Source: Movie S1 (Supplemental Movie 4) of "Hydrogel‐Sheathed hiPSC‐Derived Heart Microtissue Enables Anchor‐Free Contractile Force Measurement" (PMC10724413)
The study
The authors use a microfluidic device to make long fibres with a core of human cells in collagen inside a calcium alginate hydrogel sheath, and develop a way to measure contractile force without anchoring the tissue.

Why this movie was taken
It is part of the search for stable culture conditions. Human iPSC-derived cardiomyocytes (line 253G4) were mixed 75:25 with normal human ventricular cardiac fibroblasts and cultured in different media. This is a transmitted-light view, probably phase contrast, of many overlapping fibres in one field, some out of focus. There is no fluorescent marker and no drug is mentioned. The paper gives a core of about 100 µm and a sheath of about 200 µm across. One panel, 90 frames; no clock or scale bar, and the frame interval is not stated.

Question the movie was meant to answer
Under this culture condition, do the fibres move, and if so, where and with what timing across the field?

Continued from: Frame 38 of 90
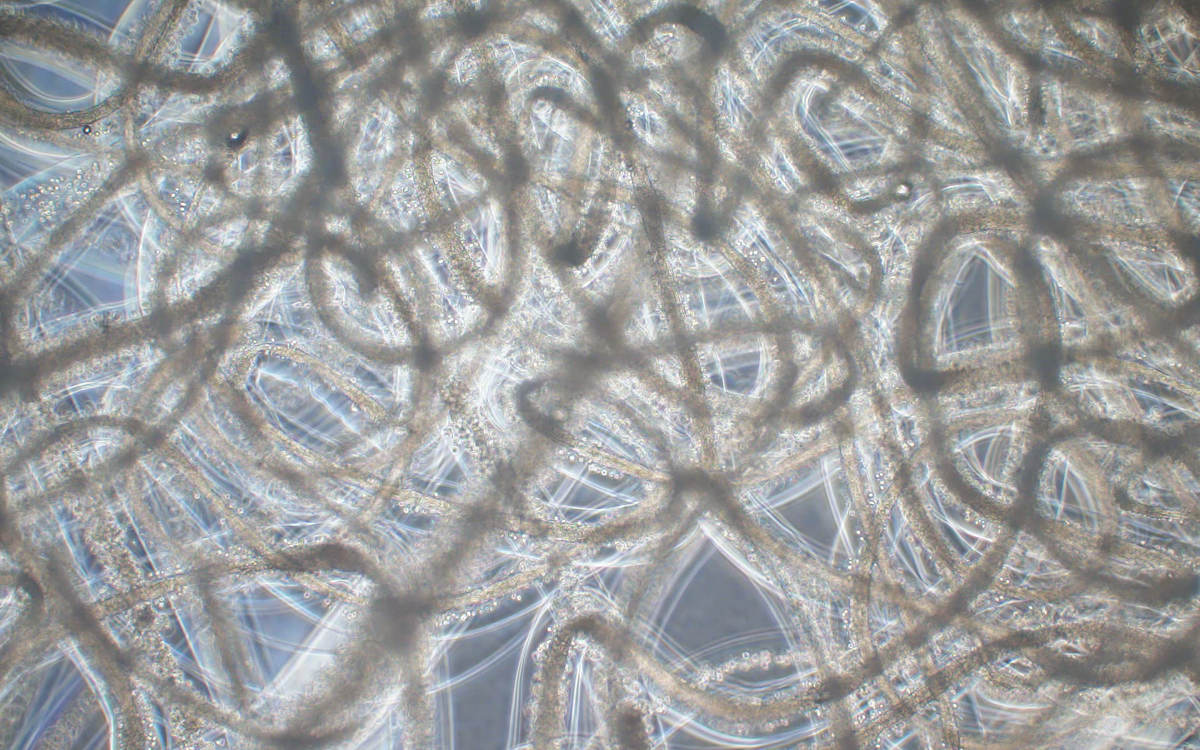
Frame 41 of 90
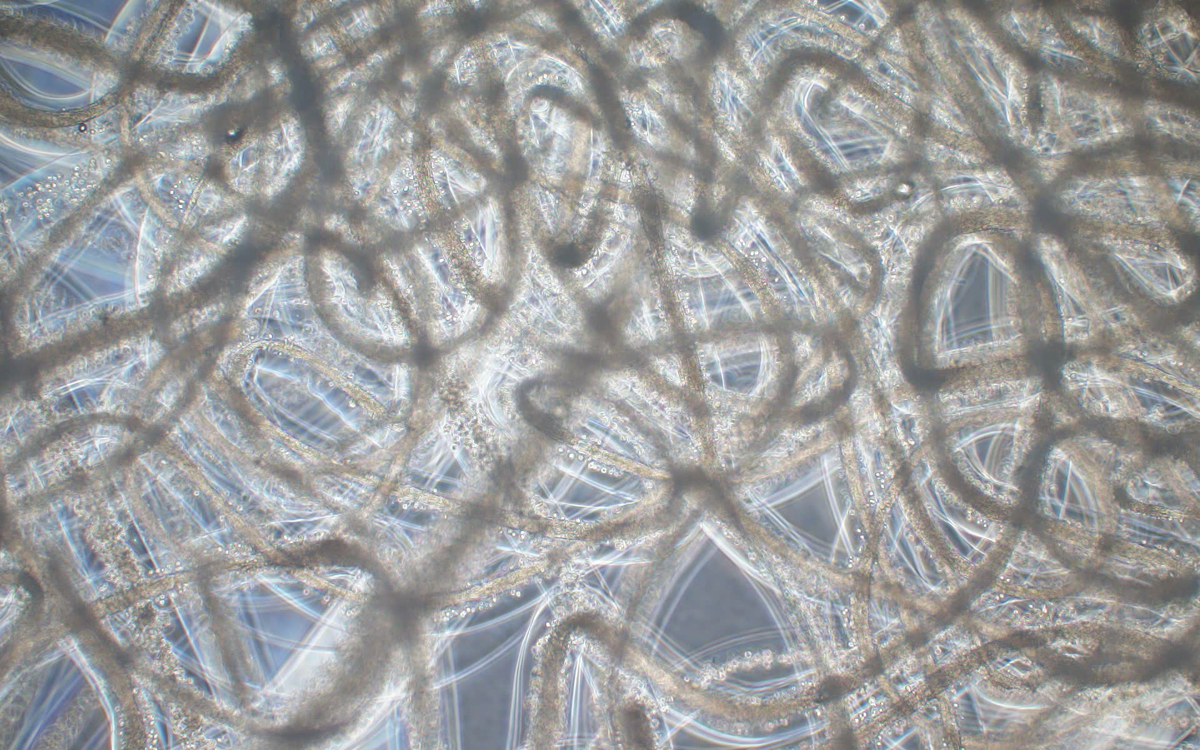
The long thick core contracts for the second time. From frame 39 it swings away from the oval loop, and by frame 41 it has moved by over a quarter of its width. As in the first stroke at frames 13 to 17, its whole visible length shifts toward the inside of its curve, and the small bodies are carried toward the near edge. The two strokes begin about 26 frames apart. Outward movement on this side is therefore the contracting phase, and the slow inward movement between strokes is relaxation.

The oval loop follows the core by about a tenth of a core's width, probably because touching sheaths pass some of the pull. The bright body near the large loop is relaxing instead, so the two sides are out of step. Fibres toward the near edge and below also shift, so part of this is passive.

The last step is larger than its neighbours across the whole culture, so a little time may be missing just before frame 41, and the stroke may look more abrupt than it was.

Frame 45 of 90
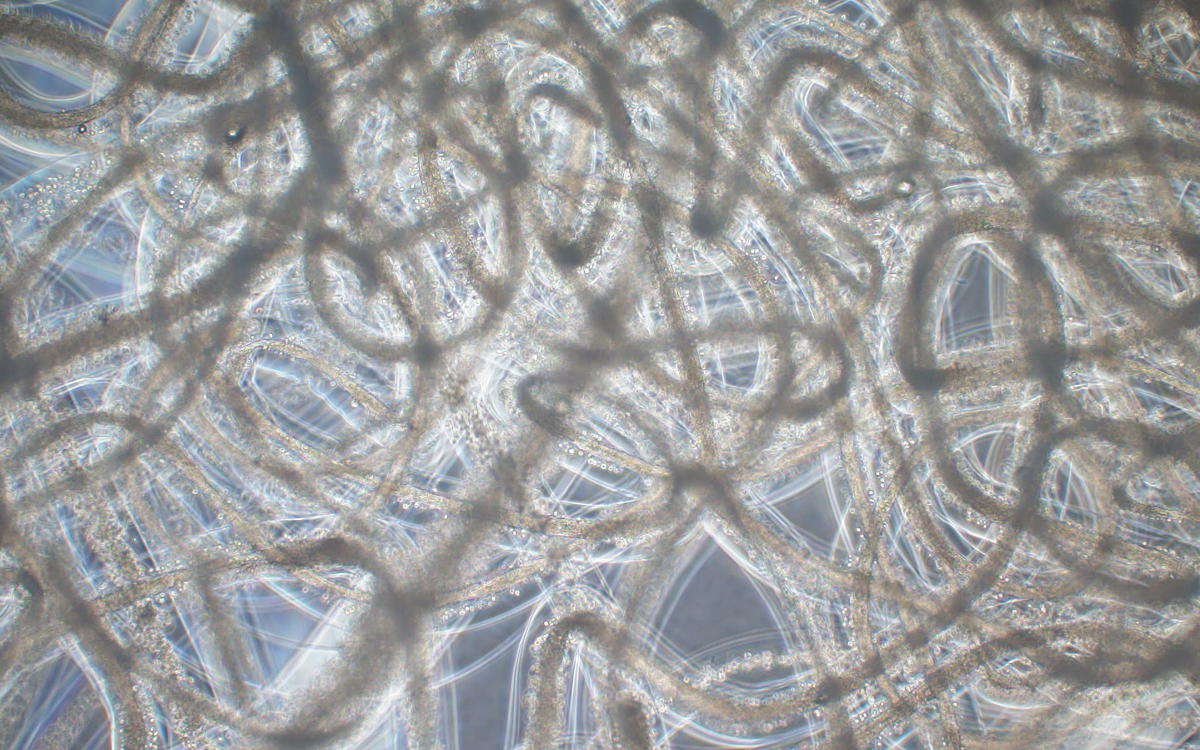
The granular core among the rounded loops contracts, the first clear twitch of this fibre in the movie. Starting at about frame 42, its upper stretch moves by about a quarter of a core's width, and a farther stretch that curves on toward the large loop moves by about a fifth within a frame or two. Both shift toward the inside of the curve, which favours shortening of one long core over a passive drag. While it moves, the granular stretch blurs briefly and its round cells shift with it, but most of the culture keeps its sharpness, so this is movement of the tissue and not a change of focus.

Its coarse texture and loose marginal cells evidently do not prevent it from contracting.

The long thick core reaches the end of its second stroke near frame 43, holds briefly, and begins to return. The central junction is drawn up slightly toward the granular core. Other cores near the large loop change little. The two contracting fibres start about three frames apart, which again points to separate pacing.

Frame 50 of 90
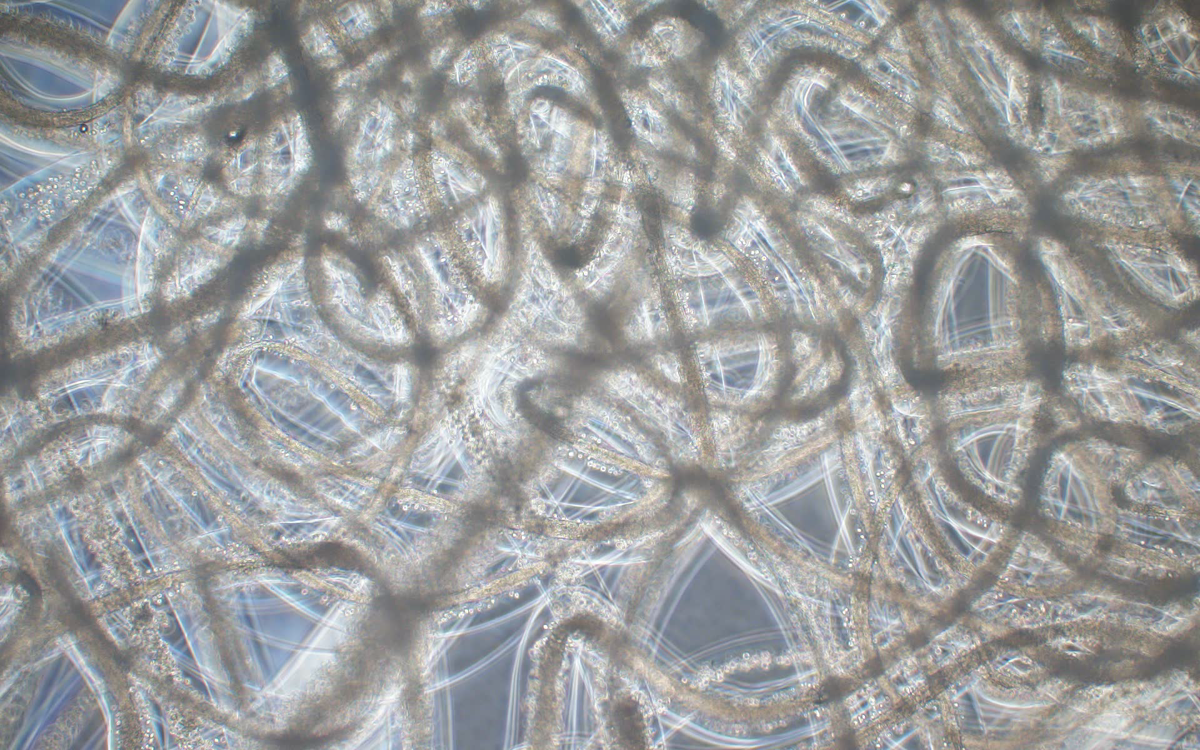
Two cores relax together. The granular core among the rounded loops, which peaked near frame 46, springs back by about a fifth of its width and is nearly in its starting place by frame 50. Its farther stretch returns more slowly. The long thick core swings back toward the oval loop by about a sixth of its width as its second contraction ends. Both recoveries are smooth and reverse almost the whole stroke, as expected when cardiomyocytes relax and the collagen core and alginate sheath recoil elastically.

The pile of fibres below the dark junction also moves back by about a quarter of a core's width, probably carried by its neighbours. The bright body near the large loop drifts slowly outward as it recovers. At the very end, the bent core below the central junction starts to move toward the large loop again.

This is a mostly relaxing interval rather than a quiet one: few cores start to contract, but several are still in motion.

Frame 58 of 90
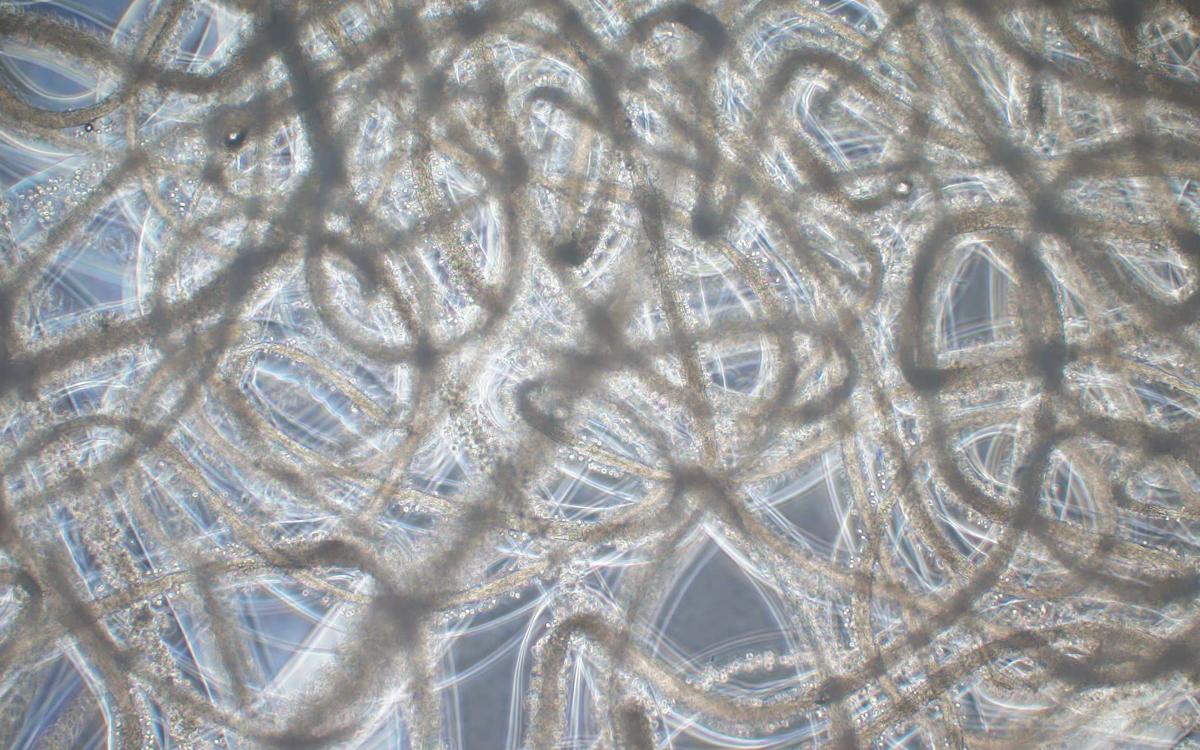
The bent core below the central junction contracts for the third clear time, at frames 50 to 53, and once more the crossing core in the large loop and its continuation follow by about two frames. The same delay has now appeared in three beats, about 21 and 15 frames apart, so the rhythm is repeated but not perfectly even. This strengthens the view that the two stretches form one linked tissue. The delay could be electrical conduction along the core, or the time taken for a pull to pass through it.

The bright body near the large loop is drawn toward the middle of the culture again from about frame 53, by roughly an eighth of a core's width, and the arch shifts too. On the opposite side the outermost small body is pulled inward by nearly a fifth of a core's width and starts to return, while the inner one moves little sideways. The long thick core creeps slowly toward its relaxed position. Different regions contract at different times, so no single rhythm governs the tangle.

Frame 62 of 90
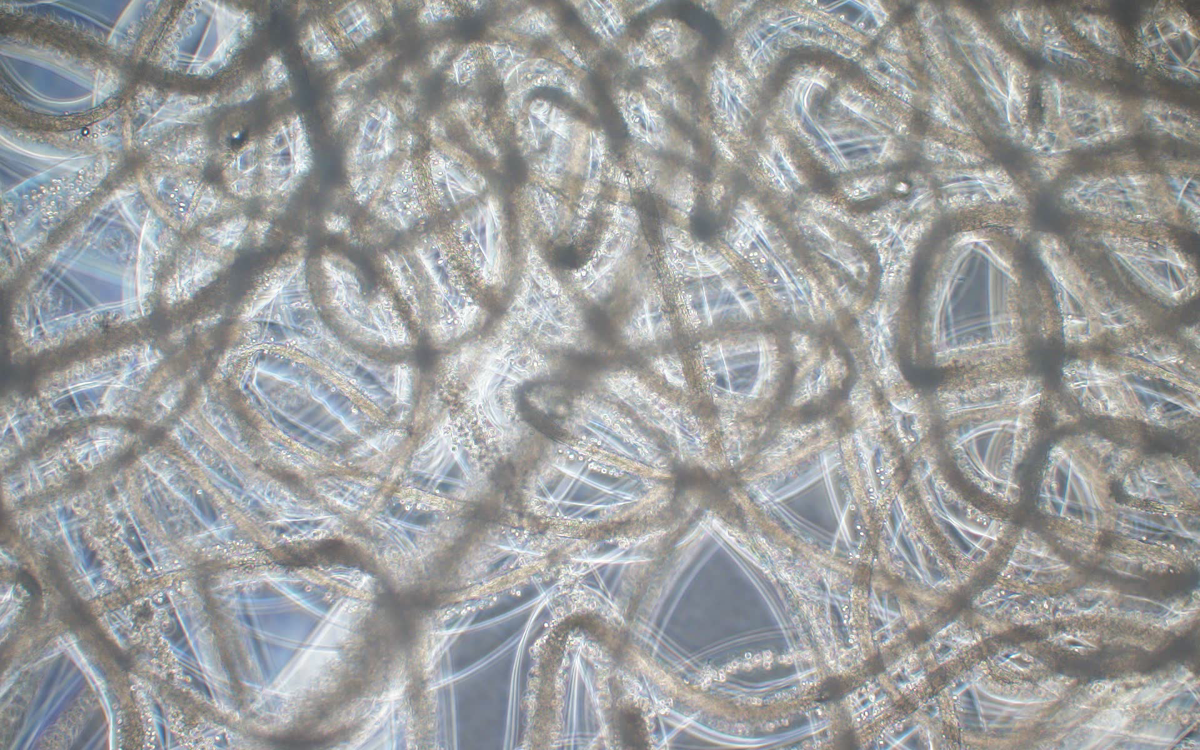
The core descending from the central junction twitches again. Between frames 59 and 62 it moves toward the inside of its curve by about a quarter of a core's width, and cores toward its far end shift by slightly more at the same time. The same group twitched together at about frames 5 to 9, so the event has recurred after about 54 frames. Its simultaneous repeat along this length suggests one contracting fibre, or neighbours bound tightly enough to move as one. The rapid start fits cardiomyocyte shortening rather than collagen compaction.

The central junction, at this core's near end, shifts only a little, as would be expected of an anchor made by crossing fibres.

On the side away from the large loop, the outermost small body returns toward the near edge after its inward pull, while its partner edges inward, so the two separate. The long thick core is relaxed and the bright body barely moves. The descending core beats far less often than the thick core or the crossing core, so the fibres differ in rhythm as well as phase.

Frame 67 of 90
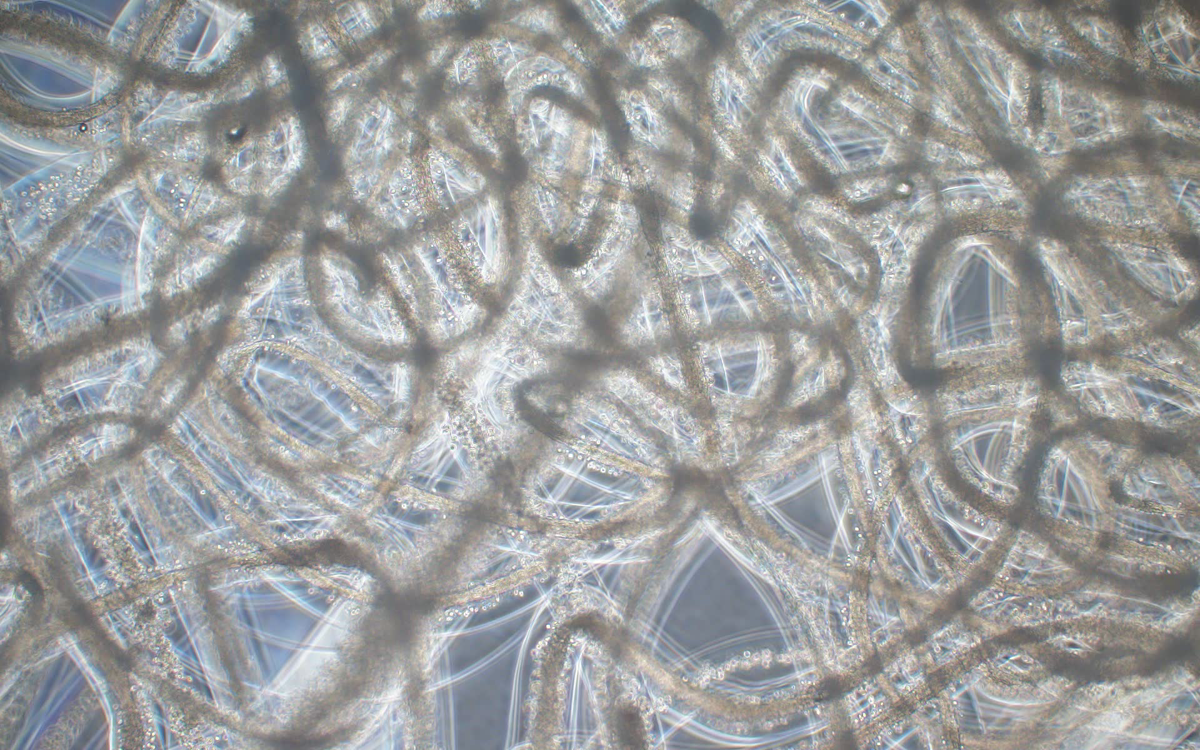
The long thick core begins its third contraction. From frame 65 it moves quickly away from the oval loop, by about a quarter of its width, along its whole visible length and toward the inside of its curve. The three strokes begin at about frames 13, 39 and 65, so this core keeps a regular beat of about 26 frames. Both small bodies are again carried toward the near edge, and the oval loop is dragged by about a tenth of a core's width, much as at frame 41, probably through touching sheaths. A core that repeats the same movement at even intervals is more likely to be contracting than swaying in the medium.

At the same time the descending core below the central junction relaxes, returning most of the way from its twitch, and the junction shifts slightly with it. The bent core starts another small stroke toward the large loop near frame 65. The fibres thus continue to contract and relax independently of one another.

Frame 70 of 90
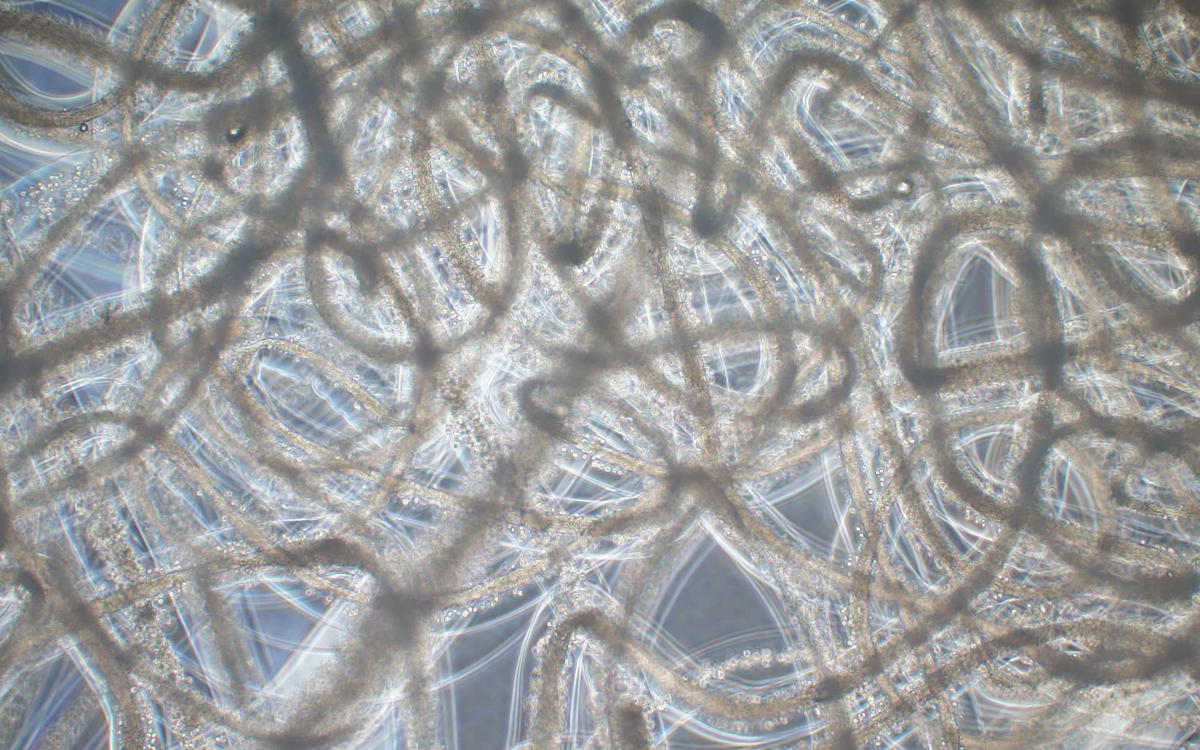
The long thick core completes its third stroke and holds near its outermost position at about frame 69, moving by a further twelfth of its width or less. The two small bodies hold their places with it. The brief hold resembles those near frames 17 and 43, so it is probably the sustained peak of a twitch before the sarcomeres relax, and not a balance between unrelated forces.

In the large loop the crossing core and its continuation start to move toward the arch again at about frame 68, a few frames after the bent core below the central junction. This is the fourth time the two stretches have followed in this order, although the stroke is smaller than before. A tight bend of core above the central junction also starts to move, and much of the tissue between the oval loop and the large loop shifts slightly toward the latter, probably as a passive response. The arched core stays quiet.

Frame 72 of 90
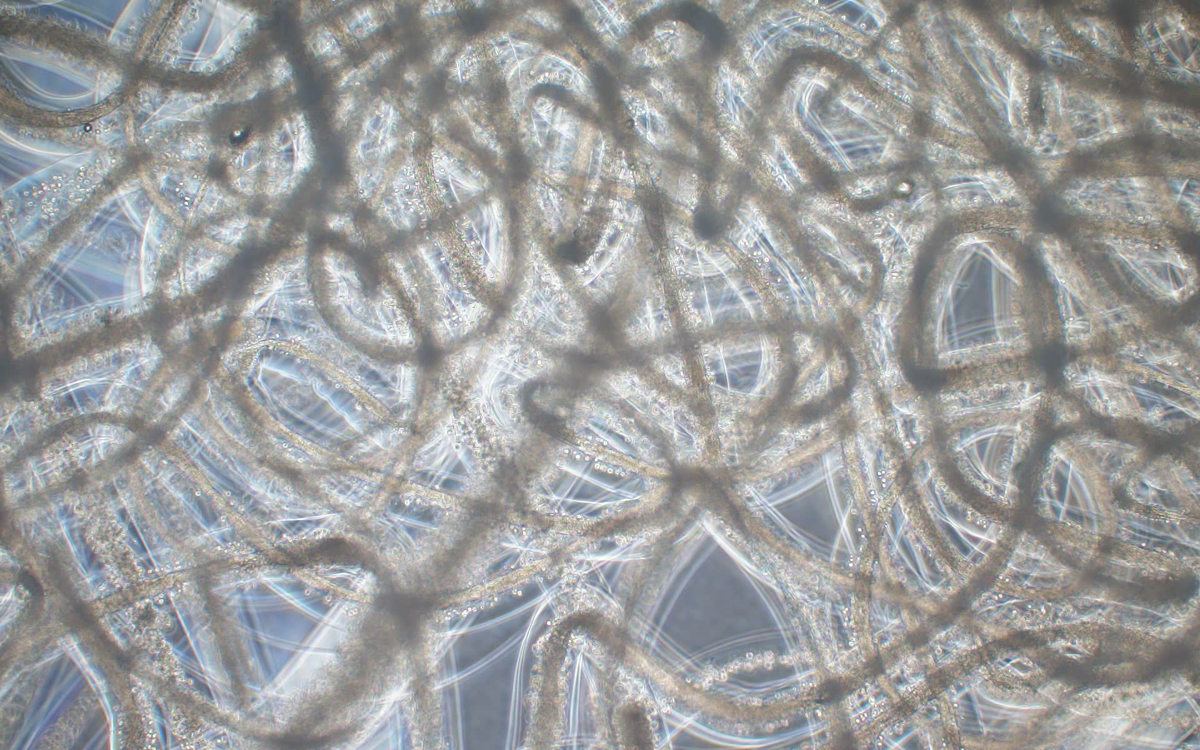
The long thick core relaxes and swings back toward the oval loop by about an eighth of its width, while the arc beside the inner body returns by nearly a fifth. The two small bodies are carried toward the middle of the culture. As in the two earlier beats, the return follows a hold of a few frames, so the inward movement is the relaxing phase and the rhythm of this core is consistent. This weakens slippage between sheaths as an explanation, because slippage would not return the core to the same place each time.

The oval loop and central junction shift by much less, and the bright body near the large loop barely moves, so whole-dish drift is unlikely.

Most of the return falls in the first step, which is larger than usual throughout the culture. Some time may be missing there, so the recoil could have been slower than it looks.

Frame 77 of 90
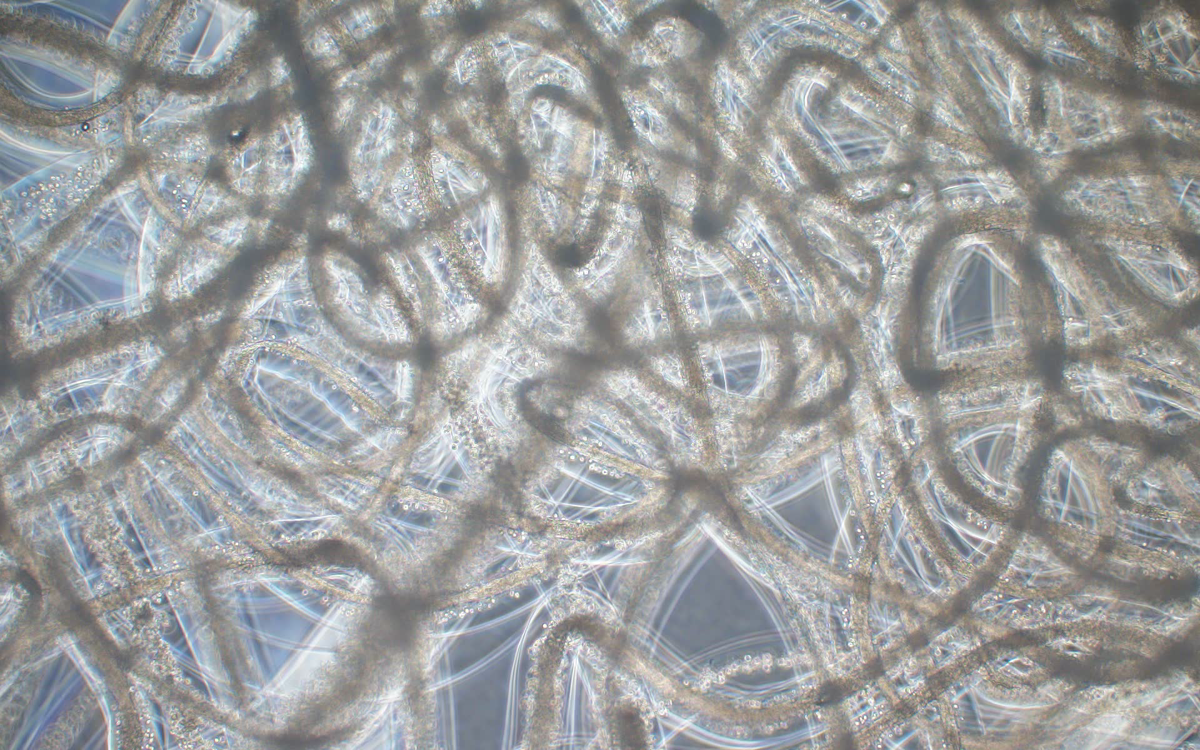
The fibres are mostly relaxing. The long thick core goes on creeping toward the oval loop, the slow last part of its third recoil. The bent core below the central junction eases back away from the large loop by about a sixth of a core's width, and the crossing core in that loop settles away from the arch by about a tenth. These last two stretches contracted together, and they recover together too.

Both small bodies on the side away from the large loop drift slightly back toward the near edge, by less than a tenth of a core's width, although the core beneath them is still moving inward. Much of the tissue shifts a little in the same direction, so this part is probably passive. The bright body near the large loop returns slightly outward.

No core clearly starts to contract. As around frame 50, the interval falls between beats for most of the fibres, and the slow, shared settling fits elastic recoil of collagen and alginate.

